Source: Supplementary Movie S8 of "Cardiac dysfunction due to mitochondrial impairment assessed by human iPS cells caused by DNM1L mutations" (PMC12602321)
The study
The authors made induced pluripotent stem cells from two children with DNM1L mutations (the gene for Drp1, a mitochondrial fission protein) and from a healthy donor, turned them into cardiomyocytes, and compared their mitochondria, calcium handling and beating.

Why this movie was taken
It belongs to a set of 15 movies of beating cardiomyocytes, before and after stepwise isoproterenol (0.03, 0.1, 0.3 and 1.0 µM; each dose applied for 5 min), which is used to speed up beating. The file does not say which line or dose it shows; with three lines and five conditions, the numbering suggests patient 1 (p.Leu406Ser) at 0.1 µM, but this is inferred. Single-panel, label-free phase contrast, 4× objective, SI8000 live imaging system; no fluorescent marker. Cells are in a 24-well plate, differentiated for over 60 days. Recordings lasted 10 s at 150 frames/s; the time between frames of this file is not stated and no clock is printed. Scale bar 200 µm.

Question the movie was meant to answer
How do these cardiomyocytes move as they beat (rate, contraction speed, relaxation speed) in this condition?

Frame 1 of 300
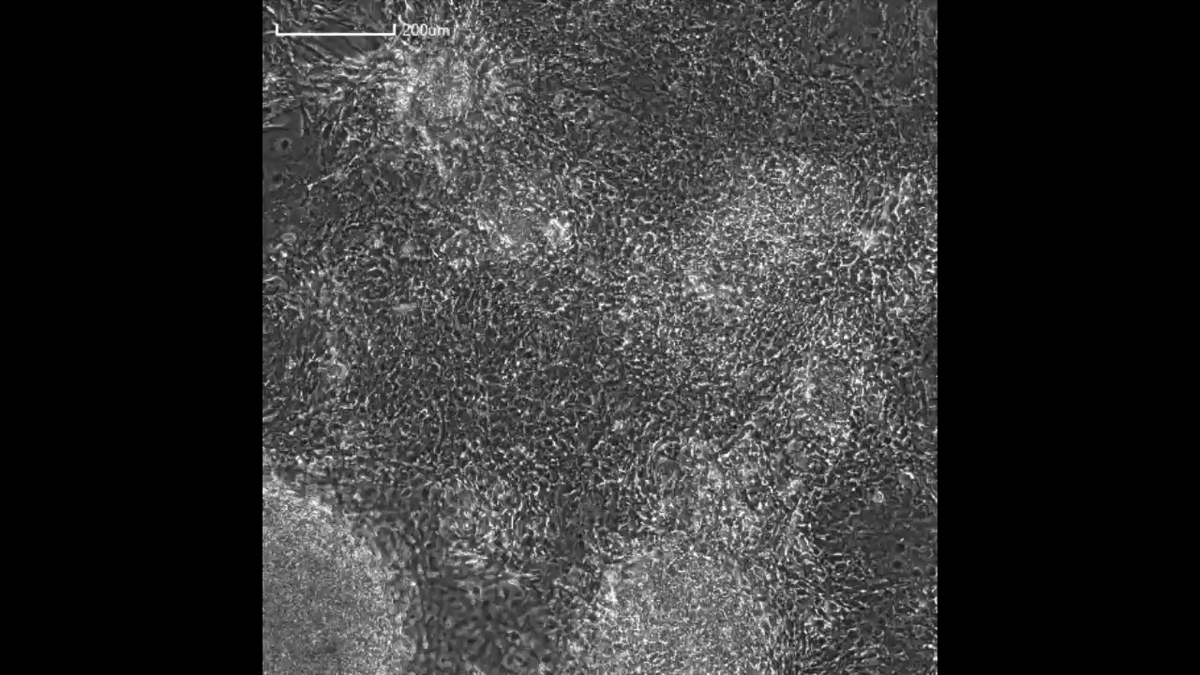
The iPSC-derived cardiomyocytes have joined into a crowded, continuous sheet that fills the field and piles up into dense mounds, the most sharply outlined a rounded one cut off by the edge of the field. Thin, smooth areas near the margins probably hold flatter, spread cells, perhaps non-myocytes, although phase contrast cannot identify them, and strands of elongated cells fan out from one thick cluster as if drawn along lines of tension.

In such cultures, pacemaker-like cells fire spontaneously and gap junctions pass the action potential from cell to cell. Calcium entering through L-type channels triggers release from the sarcoplasmic reticulum, myosin pulls on actin, and relaxation follows as SERCA and the sodium-calcium exchanger clear the calcium. Isoproterenol, through β-adrenergic receptors, cAMP and PKA, normally quickens all three steps: firing, shortening and relaxation. Cross-bridge cycling and calcium pumping both consume ATP, so a Drp1 defect that disturbs mitochondrial fission could limit the response. If this is patient 1 at 0.1 µM, as the numbering suggests, the movie tests that reserve.

For now the sheet looks intact and continuous, with few rounded or detached cells. A single frame cannot show whether the myocytes are resting or mid-beat, and individual mitochondria and sarcomeres are too small to resolve at 4×.

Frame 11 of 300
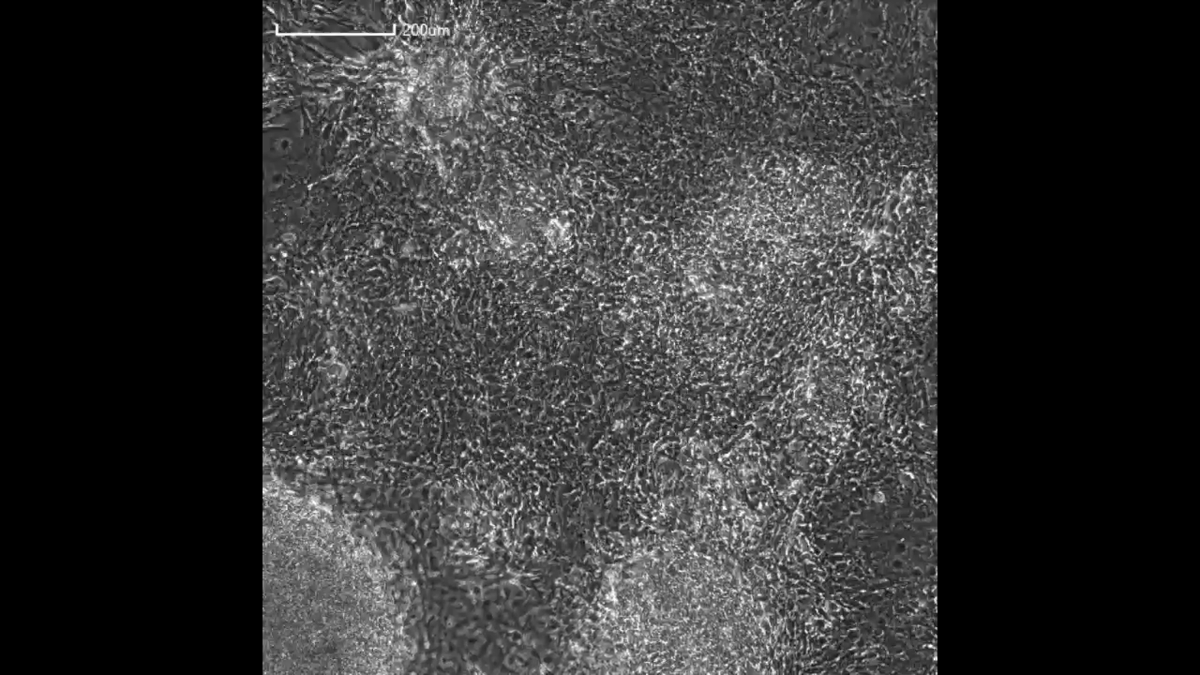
The myocytes on the side of the sheet away from the large rounded mound appear to begin a contraction late in this interval. The tissue there holds still through frame 8, which suggests diastole: calcium low and few cross-bridges attached. By frame 11 a bright cluster and the curved cell beside it have shifted together by a few micrometres, toward the nearby elongated strands. Neighbouring cells move in roughly the same direction, as expected when coupled myocytes shorten and drag the cells attached to them, so some of the moving cells may be passive. The rounded mound barely moves, perhaps because it is stiff, non-contractile or not yet activated.

The earlier frame can now be read as probably resting. If the 300 frames span the 10 s recording, the rest lasted at least about 0.2 s and the shift arose within 0.1 s. Calcium release and active myosin are inferred, and one displaced frame cannot yet show peak, relaxation, rate or an isoproterenol effect.

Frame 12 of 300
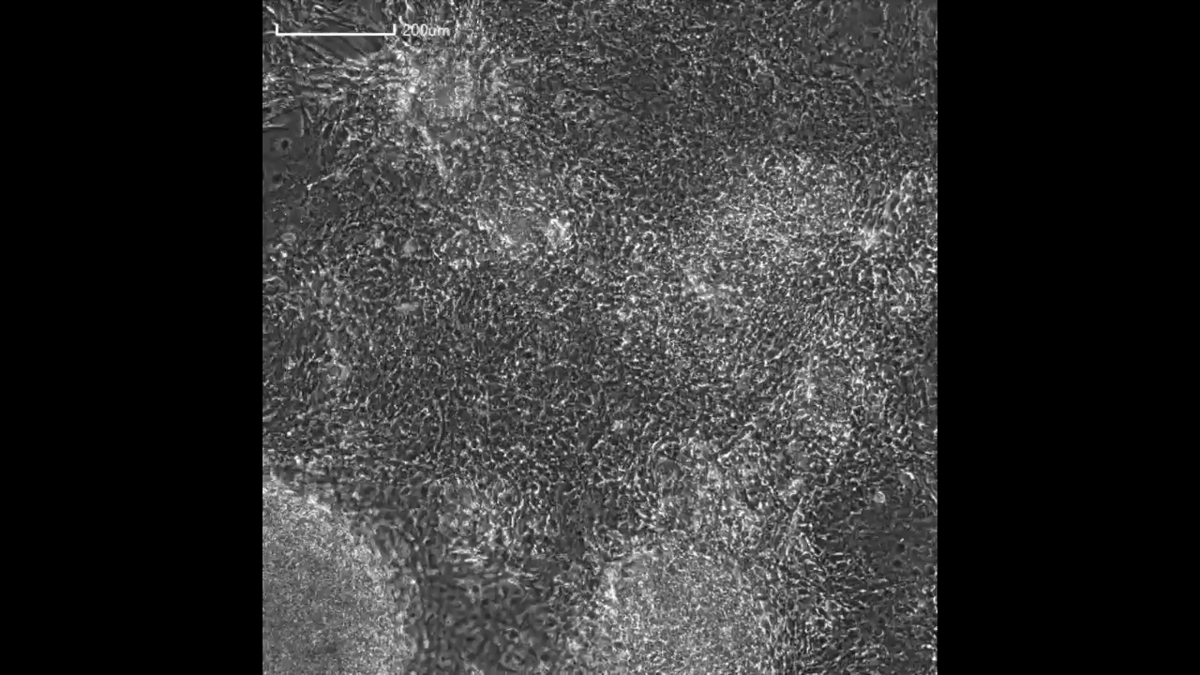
The contraction now involves most of the sheet. The far-side cells that moved first reach their greatest displacement, about 4 µm, while tissue on the side nearer the rounded mound starts to move, and a small bright cluster there is drawn 2–3 µm toward the middle of the sheet. Cells in the gap between the two mounds reverse: having been pulled 1–1.5 µm toward the early side, they now move several micrometres toward the rounded mound. That reversal suggests passive stretch by early neighbours, then local shortening or a stronger pull from the other side. The rounded mound still hardly moves, which makes it look like a stiff or weakly contracting neighbour, although late activation remains possible.

If the frames are about 33 ms apart, the near side lags by roughly one frame over about 0.9 mm. In other iPSC-cardiomyocyte sheets the action potential travels at about 0.2 m/s, which would cover that distance in about 5 ms, and the order in which regions start to contract does not strictly follow the electrical order (PMC7511828). Local differences in calcium release, stiffness and passive pull therefore probably add to the delay. Relaxation is not yet visible.

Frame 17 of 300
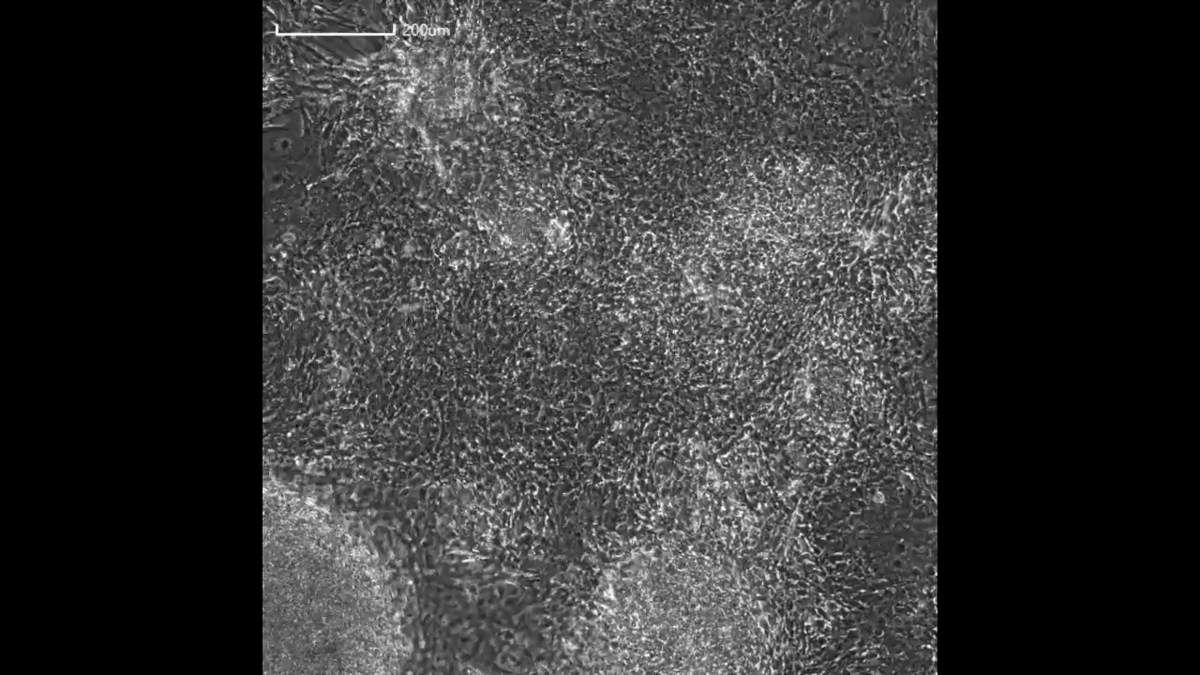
The cardiomyocytes around the rounded mound finish shortening and hold near their peak, while those on the far side are already relaxing. Cells in the gap between the two mounds travel furthest, about 12 µm toward the rounded mound, and the streak-like cells there go about 7 µm; most of this happens between frames 12 and 15. The tissue bordering the mound's upper edge moves the same way by about 5 µm, but the bright cluster farther above it moves about 6 µm toward the middle of the sheet and downward. These pulls converge on the tissue beside the mound, which itself moves less than about 0.5 µm, so there are several pulling centres and some cells are probably passively dragged.

The far-side cells fall from about 4 µm to 1 µm by frame 17, so contraction ends in the order in which it began there. In the held regions, calcium probably remains high enough to keep cross-bridges attached against the recoil of neighbours and matrix. If the frames are about 33 ms apart, shortening took roughly 0.13–0.17 s and the hold about 0.05 s. PKA normally hastens relaxation through phospholamban and troponin I; that effect cannot be judged yet.

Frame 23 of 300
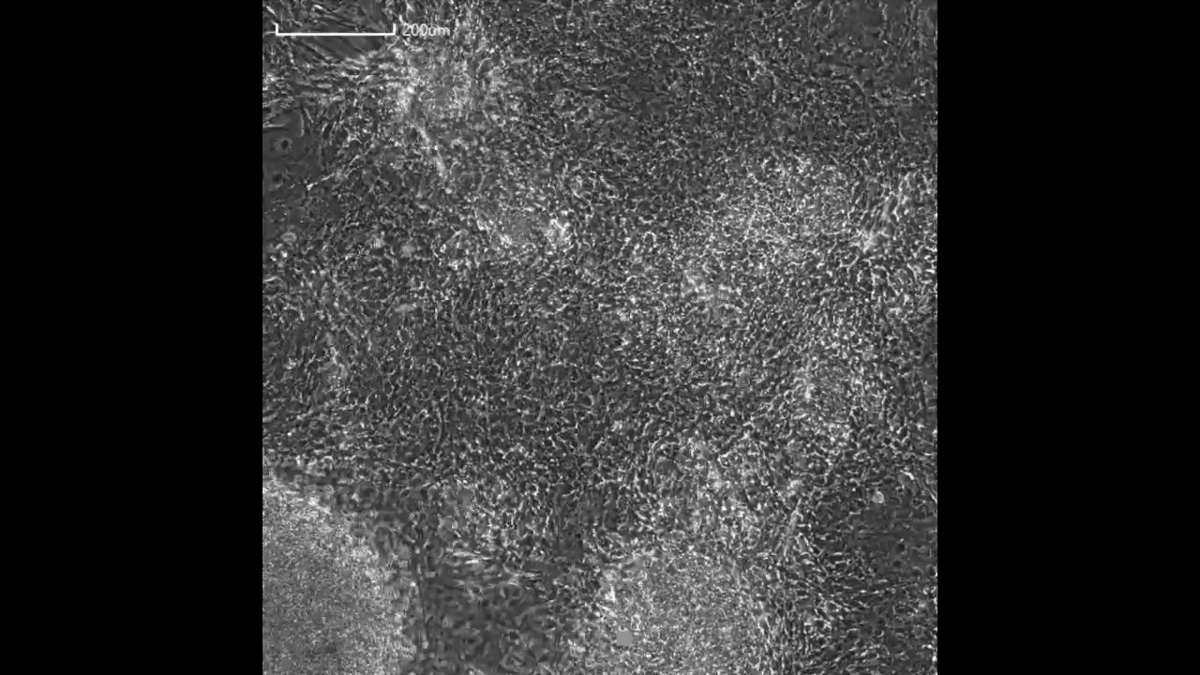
The myocytes around the rounded mound leave their hold and relax. Cells in the gap between the mounds move back from about 11 µm of displacement to about 3 µm, the bright cluster above the mound retreats outward from about 6 µm to just over 1 µm, and the cells along the mound's edge move away from it. Reversal from every direction fits falling tension better than a second contraction.

The far-side cells, which contracted first, are ahead: by frame 18 they have passed their resting place by about 1 µm. They are probably stretched past rest because relaxed tissue yields to neighbours that are still shortened, so relaxation is uneven across the sheet. Underneath, SERCA and the sodium-calcium exchanger are probably lowering calcium, so that cross-bridges detach and stretched neighbours and matrix recoil.

The return starts at frames 17–18, within about 0.1 s of peak if frames are about 33 ms apart. The picture barely updates from frames 19 to 21, so the pause there probably belongs to the video coding and the speed of this relaxation cannot be trusted. Without a baseline, neither isoproterenol nor Drp1 can be credited with the timing.

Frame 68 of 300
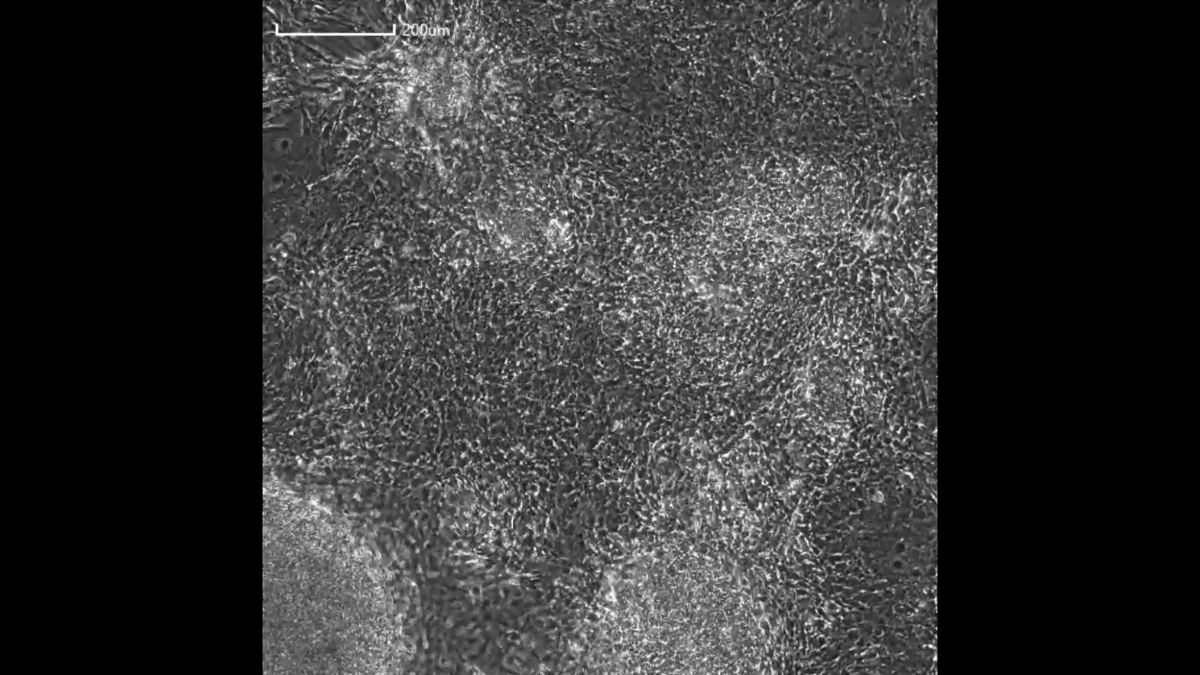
The cardiomyocytes complete two more contractions here and are almost back at rest, so the first movement belongs to a regular beat. Shortening starts near frames 33 and 55. Between them the cells beside the rounded mound and in the gap settle by about frame 46 and lie still until frame 54, as expected in diastole, when calcium is low.

In the second of these beats, cells in the gap again move about 12 µm toward the rounded mound, peak at frames 58–60, reverse from about frame 61 and lie within 1 µm of rest by frame 68. The same regions move in the same directions as in the first beat, which suggests a fixed pattern of activation and stiffness. Relaxation takes longer than shortening: if frames are 33 ms apart, shortening lasts about 0.1–0.15 s, and the return falls quickly at first and then tails off over about 0.3 s.

Onsets near frames 11, 33 and 55 give a 22-frame cycle, roughly 82 beats per minute at that spacing. The sheet recovers its resting layout after each beat, so calcium removal and cross-bridge detachment keep pace, with no contracture. Without a baseline, the rate cannot be credited to isoproterenol.

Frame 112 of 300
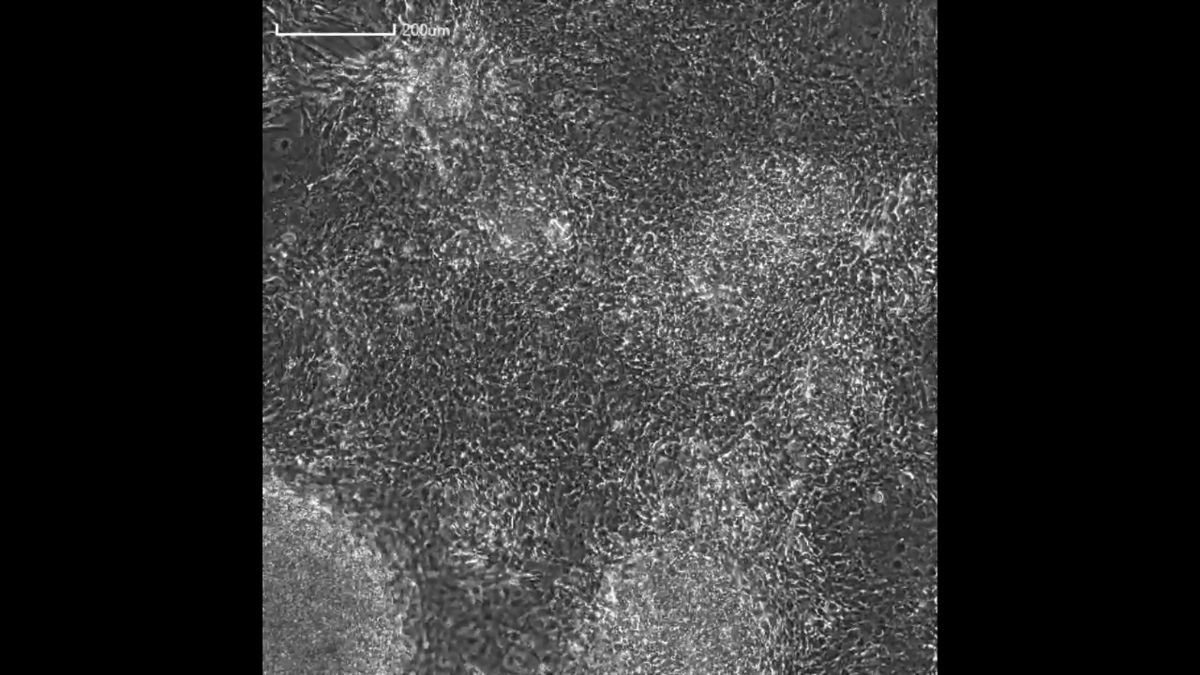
The sheet beats twice more at the same pace, with contractions starting near frames 77 and 98, and shows no lasting mechanical change. At frames 90 and 112 the cells in the gap between the mounds and just above it are finishing relaxation and lie within 1 µm of their resting places.

The fall in tension is clear in the second beat. Gap cells sit almost 12 µm from rest at frame 104 and only 2–3 µm away by frame 107. The bright cluster above the rounded mound lags behind them, while far-side cells and tissue above the mound swing 1–2 µm past rest before settling. Early relaxers are therefore probably pulled on by neighbours that are still shortened. SERCA and the sodium-calcium exchanger presumably restore low calcium between beats, and matrix and stretched neighbours recoil to the same resting length.

If frames are 33 ms apart, this interval lasts about 1.5 s. If isoproterenol had been present for 5 min, cAMP and PKA signalling would be largely established, so little further change is expected. Unchanged tissue over so short a time cannot rule out an energy deficit from impaired Drp1.

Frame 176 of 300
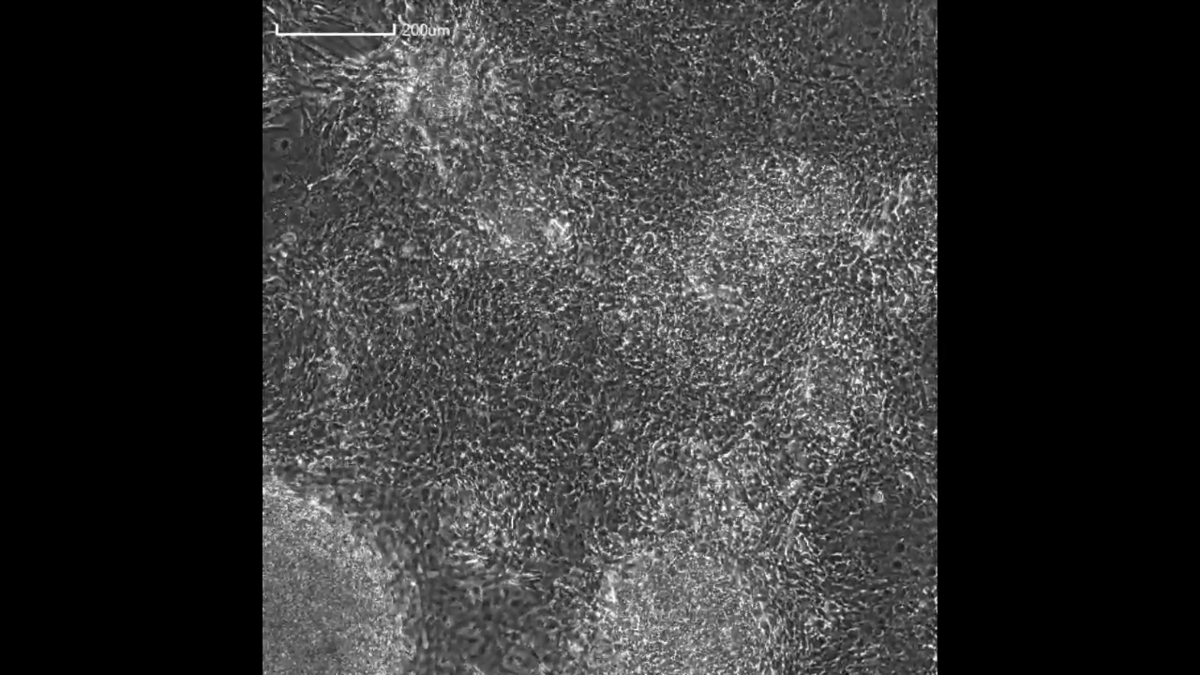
The sheet completes three more beats, starting near frames 120, 142 and 163–164, and returns to the same layout each time, so the cardiomyocytes show no progressive contracture or loss of coupling.

In the latest cycle the cells beside the rounded mound and in the gap are at rest by about frame 156 and stay there until frame 162, as expected in diastole; by frame 165 gap cells are already about 9 µm away, toward the mound. The bright cluster above the mound is drawn about 5–6 µm toward the middle of the sheet. At frame 171, when the gap cells are halfway back, this cluster is still near its peak, and it falls to about 2 µm by frame 173 and below 1 µm by frame 176. It is among the last tissue to relax, which may reflect slower local calcium clearance or a later-released load.

The cycle stays at about 22 frames, roughly 82 beats per minute if frames are 33 ms apart. Recovery of the resting length shows that calcium clearance and cross-bridge detachment keep up at this rate, but it does not measure ATP supply. Any isoproterenol or Drp1 effect cannot be judged without the baseline and control movies.

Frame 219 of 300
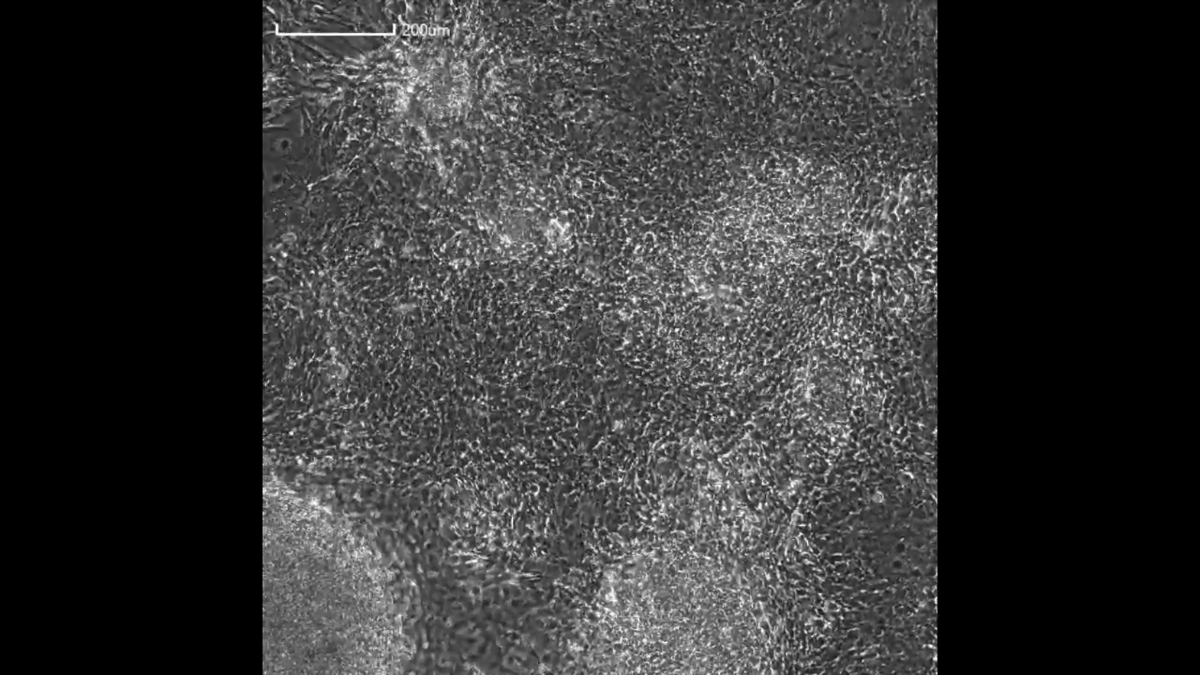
The cardiomyocytes beat twice more, starting near frames 185 and 207, at an unchanged pace, and their resting structure holds. Frames 176 and 219 both fall near the end of relaxation, 12 or 13 frames after an onset, so the cells in the central tissue and between the mounds sit in nearly the same places.

The latest beat unfolds almost fully in this interval. Gap cells move toward the rounded mound from frame 207, are 6 µm away at frame 208, pass their peak near 12 µm, are about 8 µm away and returning at frame 214, and lie just over 1 µm from rest at frame 219. The sheet repeats the same directions of pull, which argues for a stable activation pattern and stable mechanical links between cells.

With no growing shortening, spreading gap or detachment, calcium removal is sufficient to prevent contracture, and junctions and matrix hold the sheet together. That says little about energy reserve: cells with impaired mitochondrial fission could maintain this layout while pumping calcium more slowly.

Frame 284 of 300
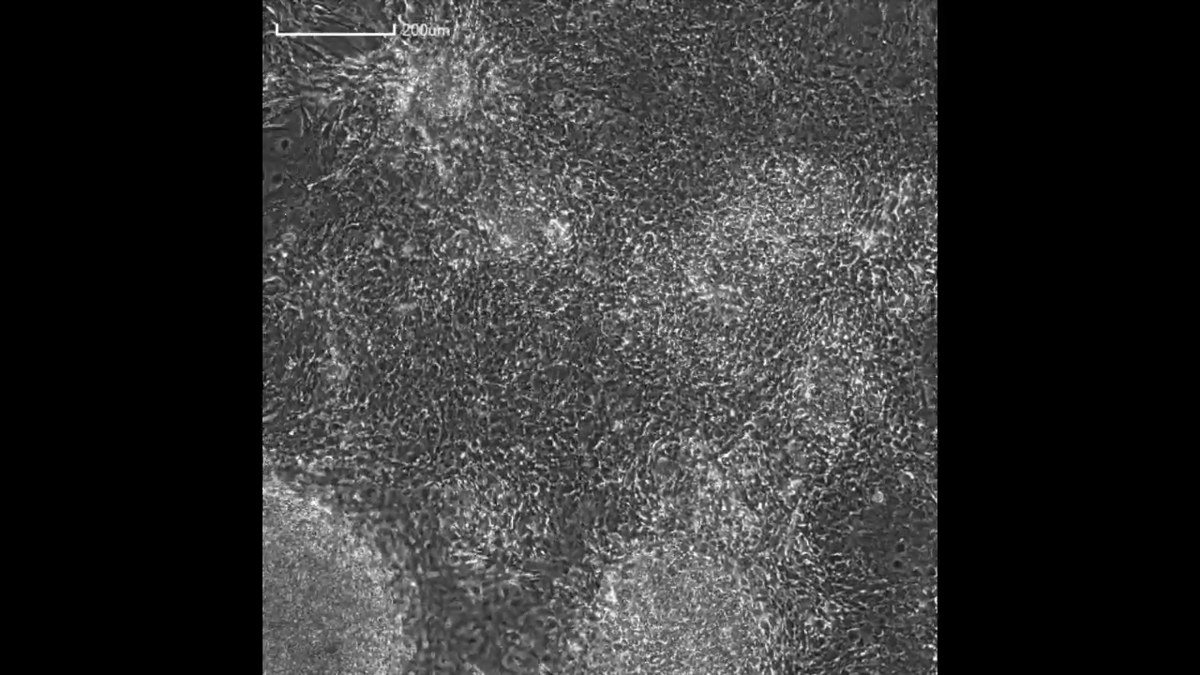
The cardiomyocytes complete three more beats, starting near frames 229, 251 and 273, and keep the same resting length and connections. This stretch adds endurance evidence rather than a new event. The cells between the mounds, the central tissue and the mound edge come back to the same places and neighbours, with no contracture, tearing or detachment.

In the latest cycle the streak-like cells and their neighbours in the gap are fully contracted by frame 276, with gap cells about 12 µm from rest toward the rounded mound, as far as in earlier beats. By frame 284 they are within 2 µm of rest and still settling. Displacement does not fade from beat to beat, so force, or the balance of pulls that moves these cells, is steady over this time.

The cycle remains about 22 frames, roughly 82 beats per minute if frames are 33 ms apart. Steady recoil to one layout fits diastolic calcium staying low and gap junctions and matrix staying intact. A stable rhythm over about two seconds cannot reveal slowed calcium pumping or an ATP shortfall from impaired Drp1.

